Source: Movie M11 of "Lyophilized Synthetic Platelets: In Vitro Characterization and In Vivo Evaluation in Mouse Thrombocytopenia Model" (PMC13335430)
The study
The authors freeze-dry liposomal synthetic platelets carrying VWF-binding, collagen-binding and fibrinogen-mimetic peptides, and test the reconstituted particles (Lyo-SP) in human plasma and blood and in mice.

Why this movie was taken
It belongs to a set comparing healthy whole blood, thrombocytopenic whole blood and thrombocytopenic whole blood plus Lyo-SP; this is the Lyo-SP condition. Human blood was reconstituted to about 20,000 platelets/µL and about 40% hematocrit, with Lyo-SP at 1000 particles per platelet, and flowed at 60 dyn/cm2 through a collagen-coated BioFlux microchannel with soluble VWF. Green is Calcein AM, labelling platelets; red is probably Cy5-labelled Lyo-SP (stated for the plasma experiments). Single panel, fluorescence microscopy. Plasma runs lasted 10 min; frame interval and scale are not given.

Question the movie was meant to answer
In platelet-poor blood given Lyo-SP, do platelets and particles accumulate on the collagen surface under flow, and if so where and how over time?

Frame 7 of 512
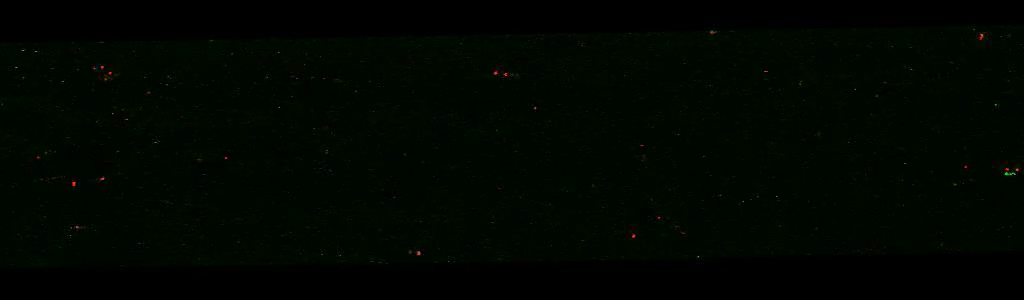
The system is a model of a bleeding vessel wall, in which blood flows over exposed collagen and platelets must catch on under high shear. In normal haemostasis, VWF binds collagen and unfolds under shear, exposing sites that tether platelets through GPIbα. Collagen receptors then hold and activate them, and activated αIIbβ3 links platelets into aggregates through fibrinogen and VWF. The recording matches the format of the whole-blood set, so red cells are probably present and should push platelets toward the wall. They may not do the same for Lyo-SP: related liposomal synthetic platelets are about 200 nm across (PMC5814434), and carriers of 500 nm or less tend to stay trapped among the red cells (PMC8059934). With about 20,000 platelets/µL, roughly a tenth of normal, few platelets are available to start or extend an aggregate. Lyo-SP are designed to anchor on VWF and collagen and present fibrinogen-mimetic peptide to activated αIIbβ3, so the scarce platelets may be recruited more efficiently. The experiment tests whether this happens under flow.

At this early moment the collagen is almost bare. The probable Cy5 Lyo-SP signal comes from a few scattered spots and small clusters, some beside or overlapping calcein signal, so the first deposits may already contain both. Calcein is otherwise a faint haze with tiny specks visible only after strong brightening, where compression makes single platelets uncertain. One frame cannot separate adherent from passing objects, and no aggregate of substantial size has formed.

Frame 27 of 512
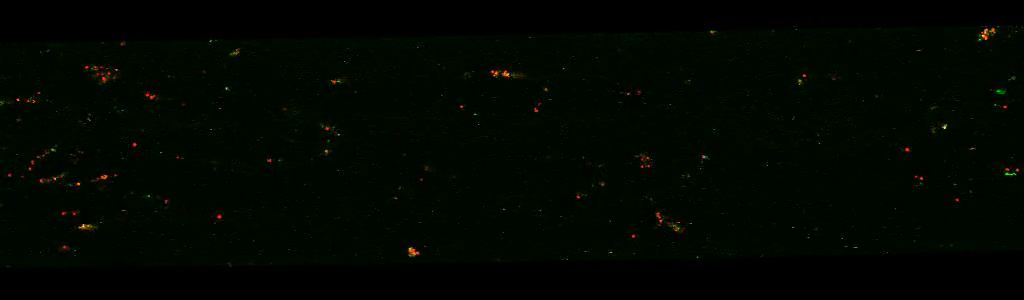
The collagen is now capturing platelets and Lyo-SP firmly. Most of the earlier deposits have held their positions against the flow and grown, so they were adherent, while a few short rows of spots vanished between frames and were probably particles in transit. New sites also appeared across the channel, so fresh capture and growth of existing deposits are running together.

Several deposits that began mainly as Lyo-SP signal, including the one by the lower wall, gained overlapping calcein. This fits particles anchoring on VWF and collagen, then holding platelets through fibrinogen-mimetic peptide and αIIbβ3. Platelets too dim to see could equally have arrived first, and overlap at this resolution does not prove binding. One compact calcein-rich deposit has little particle signal, so platelets probably can also adhere without many Lyo-SP.

Some deposits lengthen along the channel, as aggregates do under shear. An oblique string gained spots along its length, perhaps following a collagen fibre. Most of the surface is still bare.

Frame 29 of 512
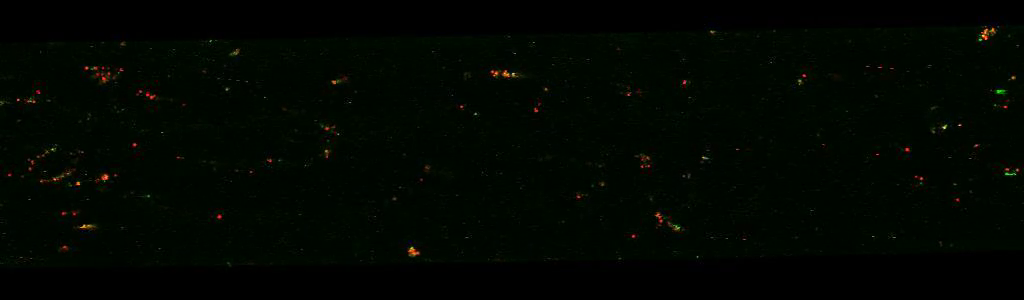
Capture on the collagen is now visibly reversible at its edges, while the established deposits hold. The main mixed deposits of platelets and Lyo-SP, including those by both channel walls, keep their positions against the flow with little net growth, as expected if many bonds share the drag.

One small addition persists: a Lyo-SP spot settles on nearly bare surface right of centre at frame 28 and is still there at frame 29. By contrast, an isolated Lyo-SP spot at lower left, in place since about frame 21, brightens at frame 28 and is gone at frame 29. Its loss probably reflects too few VWF or collagen bonds to resist shear, though a change in focus could also hide a spot.

Two other brightenings are not gains or losses of footholds. A Lyo-SP spot near the left end that was already present flashes at frame 29, and a small group to the left of the new right-hand site flashes at frame 28 and then returns to about its earlier level. Both fit a particle passing or touching briefly over a spot that stays.

One oblique string extends modestly with mixed signal, consistent with capture along a collagen fibre. Evenly spaced rows of spots that last one frame are probably objects carried past, not adherent chains.

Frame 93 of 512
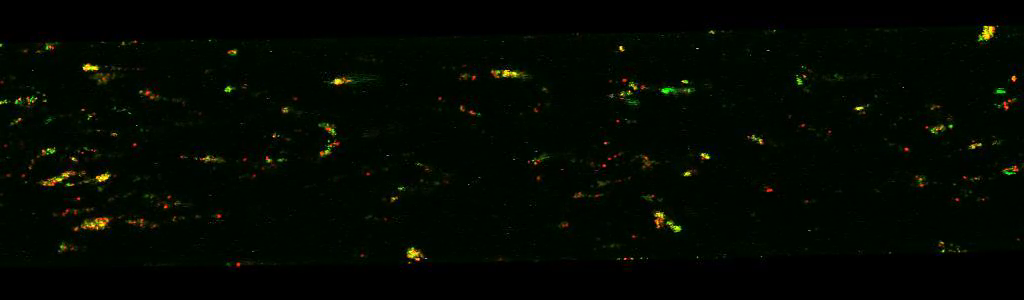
The deposits are maturing from sparse footholds into mixed platelet and Lyo-SP aggregates, because established sites now recruit faster than they lose material. The lower-left aggregate widens in a single step between frames 60 and 61, as a separate mixed cluster appears just downstream of it, and then fills in more slowly. A change this fast suggests capture of a preformed clump, or the aggregate itself spreading and shedding a piece, rather than platelets joining one by one. The neighbouring oblique string consolidates into a dense ridge, and the nearby Lyo-SP-rich cluster gains strong overlapping calcein. Activated platelets probably present αIIbβ3 that binds Lyo-SP and fibrinogen, so each capture makes another more likely.

Lyo-SP attachment alone does not ensure growth: several isolated particle spots hold their places without becoming aggregates, perhaps because no platelet has bound and activated there. Conversely, a bright calcein-rich deposit with little particle signal appears right of centre at frame 39, already whole and with its tail, and persists. It was probably a platelet clump that formed elsewhere in the blood or upstream, so platelets can also adhere without many Lyo-SP. Its tail, and another's, trail the same way along the channel, probably downstream. Much collagen remains bare, so accumulation is still patchy.

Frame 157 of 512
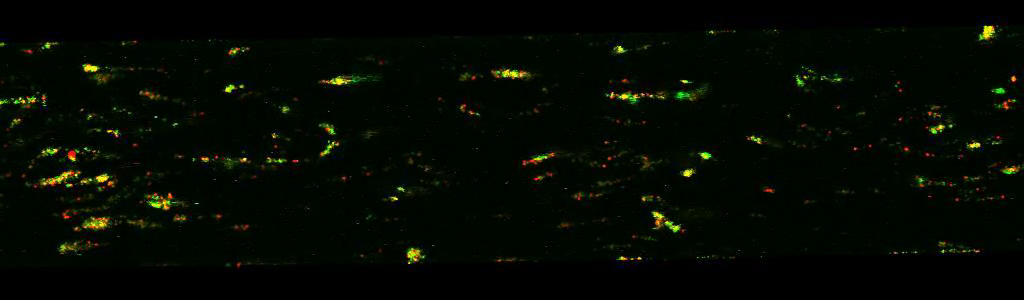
Recruitment is now shifting toward new and small sites, while the oldest aggregates mostly hold their size. In the lower left, a site that first held a faint calcein spot, and then Lyo-SP spots on its downstream side, gains both signals gradually from about frame 100. Bright calcein then fills its upstream part in a single step between frames 141 and 142 and stays, so a small platelet clump probably lodged there. Because calcein was present before the particles, this site does not show Lyo-SP acting as the first foothold; platelets and particles more likely built it together.

Right of centre, mixed captures build a row in line with the flow that reaches the calcein-rich deposit. That deposit slides the way its tail points around frames 98–100, becomes more diffuse and loses about a fifth of its calcein signal, so its anchorage was weak and it probably shed platelets. A compact mixed deposit farther right shifts the same way at frame 96 and is gone at frame 97, showing that shear can still remove mixed deposits and that flow runs in that direction.

A large Lyo-SP-rich mass lands beside the lower-left strings at frame 147, against a small mixed deposit, and keeps its place through frame 157, so it is adherent.

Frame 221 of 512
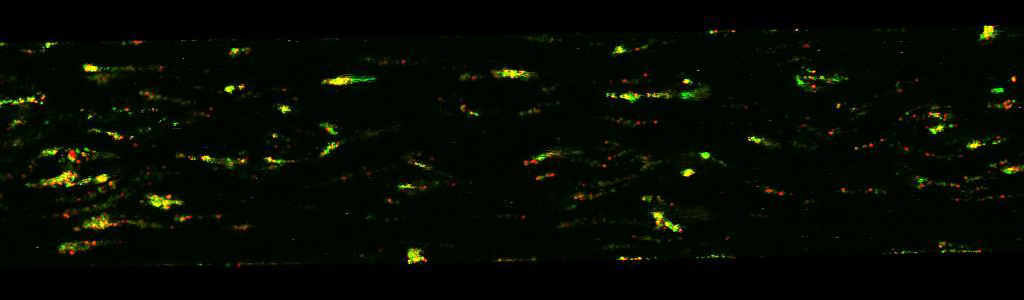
Established aggregates are now mainly consolidating, while particles and platelets add slowly at their edges and along the flow. The large Lyo-SP-rich mass at lower left stays in place throughout, so it is adherent. Calcein remains largely at its margin while small mixed deposits collect beside it, so even a large particle mass has not obviously filled with platelets.

The neighbouring mixed aggregate, which took up a platelet clump in the previous interval, gains calcein and a longer tail, probably in its slower downstream wake. Just below, a Lyo-SP spot settles by frame 163 in the gap between an aggregate and a faint streak, and persists there, perhaps helping to join them.

Recruitment also runs the other way: the branched, calcein-rich deposit at upper right gains Lyo-SP spots, its particle signal nearly doubling, consistent with activated platelets offering αIIbβ3 to particles, though VWF or collagen there could capture them too. The calcein-rich deposit right of centre spreads and edges downstream. It dims between about frames 170 and 185 but has regained its calcein by frame 221, so any platelets lost there were replaced.

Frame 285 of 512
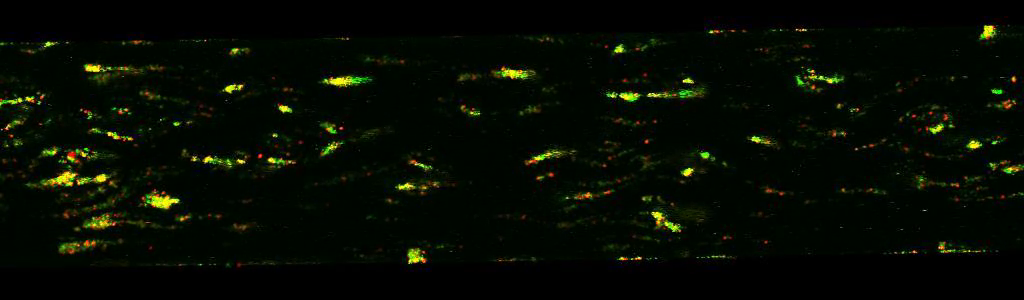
Growth is now concentrated at existing aggregates, where platelets and Lyo-SP seem to recruit each other. The mixed lower-left aggregate with the long tail gains Lyo-SP along its side and the end opposite its tail, probably the flow-facing one, from frame 232, and its outline grows by about a third. The body then becomes broader and more solidly filled with mixed signal. This edge faces incoming flow and probably exposes activated αIIbβ3 or bound VWF, so growth is not confined to the downstream wake.

The oblique string above it lengthens by frame 253 as mixed spots join its tip, and the extension persists. The arched deposit near mid-channel also consolidates. Right of centre, the diffuse calcein-rich deposit acquires more overlapping Lyo-SP signal and links more continuously with its row, so particles may be reinforcing platelets that had been spreading or shedding.

Smaller captures remain insecure, whether or not they contain both signals. Toward the right, a compact mixed clump in a group of Lyo-SP spots rearranges from about frame 229 and is gone at frame 232, leaving the spots around it. At left, a Lyo-SP spot beside a small calcein deposit stays only for frames 242–249 and a bright mixed spot only for frames 268–274. The large aggregates hold, as expected if more bonds share the drag. Bare collagen still separates most sites.

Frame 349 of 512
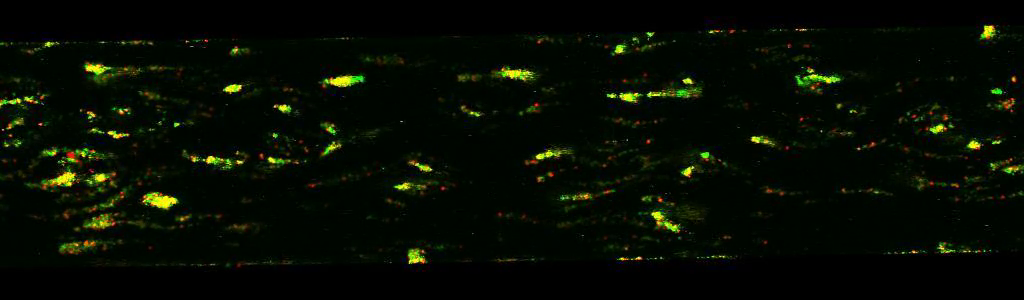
The system is now mainly strengthening the aggregates it already has. The large lower-left aggregate keeps nearly the same footprint while its flow-facing half, previously separate Lyo-SP and calcein spots, gradually fills with overlapping signal. Platelets and particles probably lodge in the gaps and bind through αIIbβ3. Actomyosin contraction in activated platelets could also draw them together, though there is no clear shrinkage to show it.

Recruitment continues at some edges, in quick steps. The aggregate near the upper left broadens between frames 311 and 312, gaining calcein along its lower side and toward its downstream end, and keeps it. A small calcein-rich deposit near the upper wall also becomes established at about frame 289 and persists, so some platelets, probably in small clumps, are still being captured.

Weakly held material still rearranges or fails to stay. The thin link between two lower-left aggregates draws into a compact piece by frame 305 and then opens into a patchier cluster by frame 307. A Lyo-SP spot just downstream of a small calcein deposit is seen at frame 317 alone, so it was in transit or touched only briefly. Much collagen remains bare, consistent with platelet supply or suitable anchoring sites limiting spread.

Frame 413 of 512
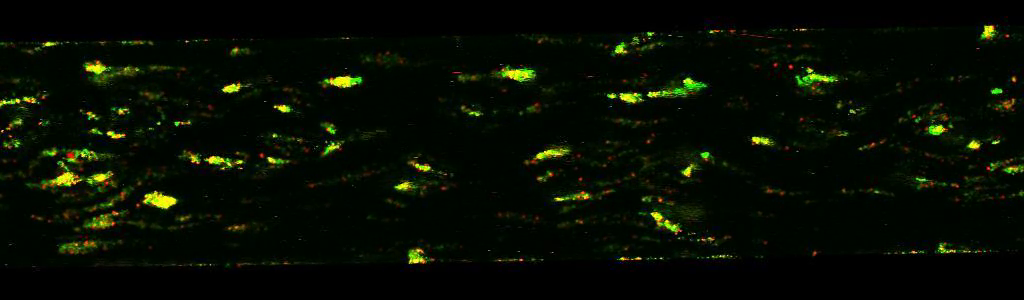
Platelet recruitment can still come in a sudden step, even though most established aggregates now simply hold. Right of centre, a dense calcein-rich mass with little Lyo-SP signal appears between frames 365 and 366 against the probable downstream side of a compact mixed deposit. It persists, partly bridging that deposit to the diffuse, calcein-rich end of the neighbouring row. Arrival within one frame suggests capture of a preformed platelet clump, perhaps in the slower wake, with αIIbβ3 bridging through fibrinogen, VWF or particles. The diffuse end beside it looks much the same before and after, so platelets shifting from there probably contributed little. After this, the junction changes little, so its bonds resist the flow.

Lyo-SP capture on sparse collagen continues spot by spot. One particle spot joins a long-standing neighbour by frame 392 and stays, but neither gains clear calcein, reinforcing that anchored particles need not seed an aggregate. A bright Lyo-SP spot at the left end is seen at frame 391, lies a little farther downstream at frame 392 and is gone at frame 393. It was probably slowed by brief contacts with the surface and then carried off.

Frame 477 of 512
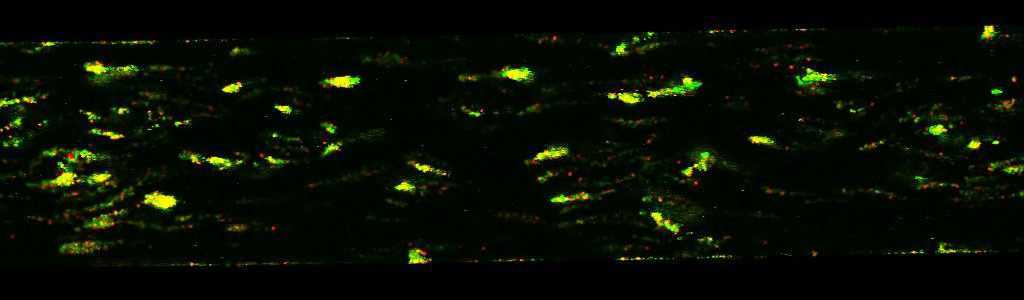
Neighbouring aggregates are now starting to join as platelets and Lyo-SP lodge between them. Right of centre, a mixed deposit and a compact calcein-rich one, separated by a gap with only a faint tail, become bridged between frames 444 and 445. Both keep their places, so they probably caught a passing mixed clump rather than being drawn together. The bridge lies in the upstream deposit's probable wake, where αIIbβ3 could hold the material through fibrinogen, VWF or Lyo-SP peptide. It persists and fills slightly through frame 477, while calcein haze around the downstream end may come from loosely held or out-of-focus platelets.

A Lyo-SP spot settles beside the bridge at frame 447 and stays; another just below it arrives at frame 475 and is still there at frame 477, too short a time to show firm adhesion. Left of mid-channel, the faint downstream tail of a mixed aggregate fills in with platelets and Lyo-SP, from a calcein spot near its tip at frame 430 to a nearly continuous mixed string by frame 460. The upper-left aggregate's tail strengthens in the same way. The dense calcein-rich junction noted earlier also holds, as do most other aggregates, so growth remains local and collagen coverage patchy.

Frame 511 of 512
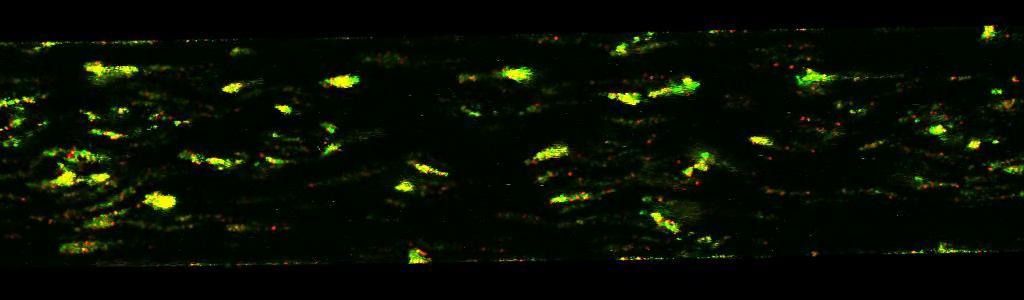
The aggregates have settled into a near-steady state in which most adherent platelets and Lyo-SP resist the flow and gains roughly balance losses. The area covered by deposits hardly changes over this interval, and the mixed deposits, the bridges right of centre and the particle cluster embedded in a lower-left deposit all hold.

The main change comes late. From about frame 504 to 511, the upper-left aggregate's probable downstream tail becomes denser and more continuous with mixed signal, frame by frame. The diffuse haze beside it does not fade, so the tail is probably catching new platelets and particles in the slower wake through αIIbβ3 rather than drawing in loosely tethered ones. A focus change cannot be excluded.

By contrast, a large Lyo-SP clump at the left end is present only at frame 500 and a Lyo-SP streak near mid-left only at frame 505, so both were in transit or barely held.

Overall, platelets and Lyo-SP co-accumulated in lasting, flow-aligned patches while much collagen stayed bare. The companion run captioned as untreated thrombocytopenic blood shows far less calcein on the surface, which fits Lyo-SP increasing platelet capture, though one run of each cannot prove it.

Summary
Under high shear, VWF and collagen should catch platelets and Lyo-SP, and activated αIIbβ3 should link them through fibrinogen, VWF or the particles' mimetic peptide. The movie shows capture and growth, not these bonds.

At frame 7 the collagen was nearly bare, with scattered Lyo-SP spots, some beside calcein. By frame 27 most had held and grown while others had vanished, and the deposits were mostly particle-rich. Calcein then caught up, so that from about frame 130 platelets marked as much surface as particles. By frame 93 mixed aggregates had formed across the channel. Growth came partly in single-frame steps: a platelet clump landed right of centre at frame 39, a lower-left aggregate widened at 61, and another took up bright calcein at 142. New material landed increasingly beside existing deposits, from about half of it by frame 93 to over four fifths after frame 221. Smaller mixed deposits were still swept away, at frames 97 and 232. Late gains included a platelet-rich mass (frame 366) and a bridge between neighbours (445). By frame 511 most deposits were near steady and much collagen stayed bare. Elapsed times cannot be given without the frame interval.

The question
The movie answers most of this. Platelets and Lyo-SP clearly accumulate and persist under flow, as patchy deposits, often elongated along the flow, with overlapping signals. Comparing frames 7, 93 and 221 shows establishment and spread; between 413 and 511 the covered area grows only about a tenth more, mostly beside deposits already there. Accumulation occurs across the collagen and along both channel edges.

The companion movies give a comparison. Near the end, calcein above the same threshold covers about 3.7% of the frame here, about 0.2% in the movie captioned S10, presumably untreated thrombocytopenic blood, and about 20% in S9, presumably healthy blood. The order holds at lower and higher thresholds, with the first gap between 11- and 30-fold. This fits Lyo-SP increasing platelet capture well short of the healthy level. It is one run of each, and different display settings or collagen coating could contribute. Overlap does not prove binding, and particle identity is inferred from the plasma experiments. The file format matches the whole-blood set rather than the plasma movies.

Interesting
First, anchored Lyo-SP differ in fate: some spots gain platelets, while others stay alone and slowly fade. Order also varies: one lower-left aggregate began with a faint calcein spot, and particles joined later. Productive sites may need an activated platelet or suitable VWF. I am fairly confident of the difference, not its cause. Single-particle tracking with labelled VWF and an activated-αIIbβ3 antibody, with and without αIIbβ3 blockade, would test it.

Second, several aggregates gain material between one frame and the next, which suggests capture of preformed platelet or mixed clumps. S10 shows steps too, but much smaller ones, so Lyo-SP may help clumps form or stick. Confidence is moderate, because the frame interval is unknown and S10 is dimmer overall. High-speed imaging and filtering the sample just before perfusion would separate these.

Third, the Lyo-SP signal falls where calcein does not. Isolated particles fade to about a quarter to a half by the end, and the upper right-hand wall aggregate and a broad lower-left one lose particle signal while their calcein holds or rises. Cy5 bleaching, dye loss or burial of particles under platelets could explain this; shedding of platelets is less likely. Confidence in the cause is low. Intermittent illumination, a second lipid label and confocal stacks would test it.

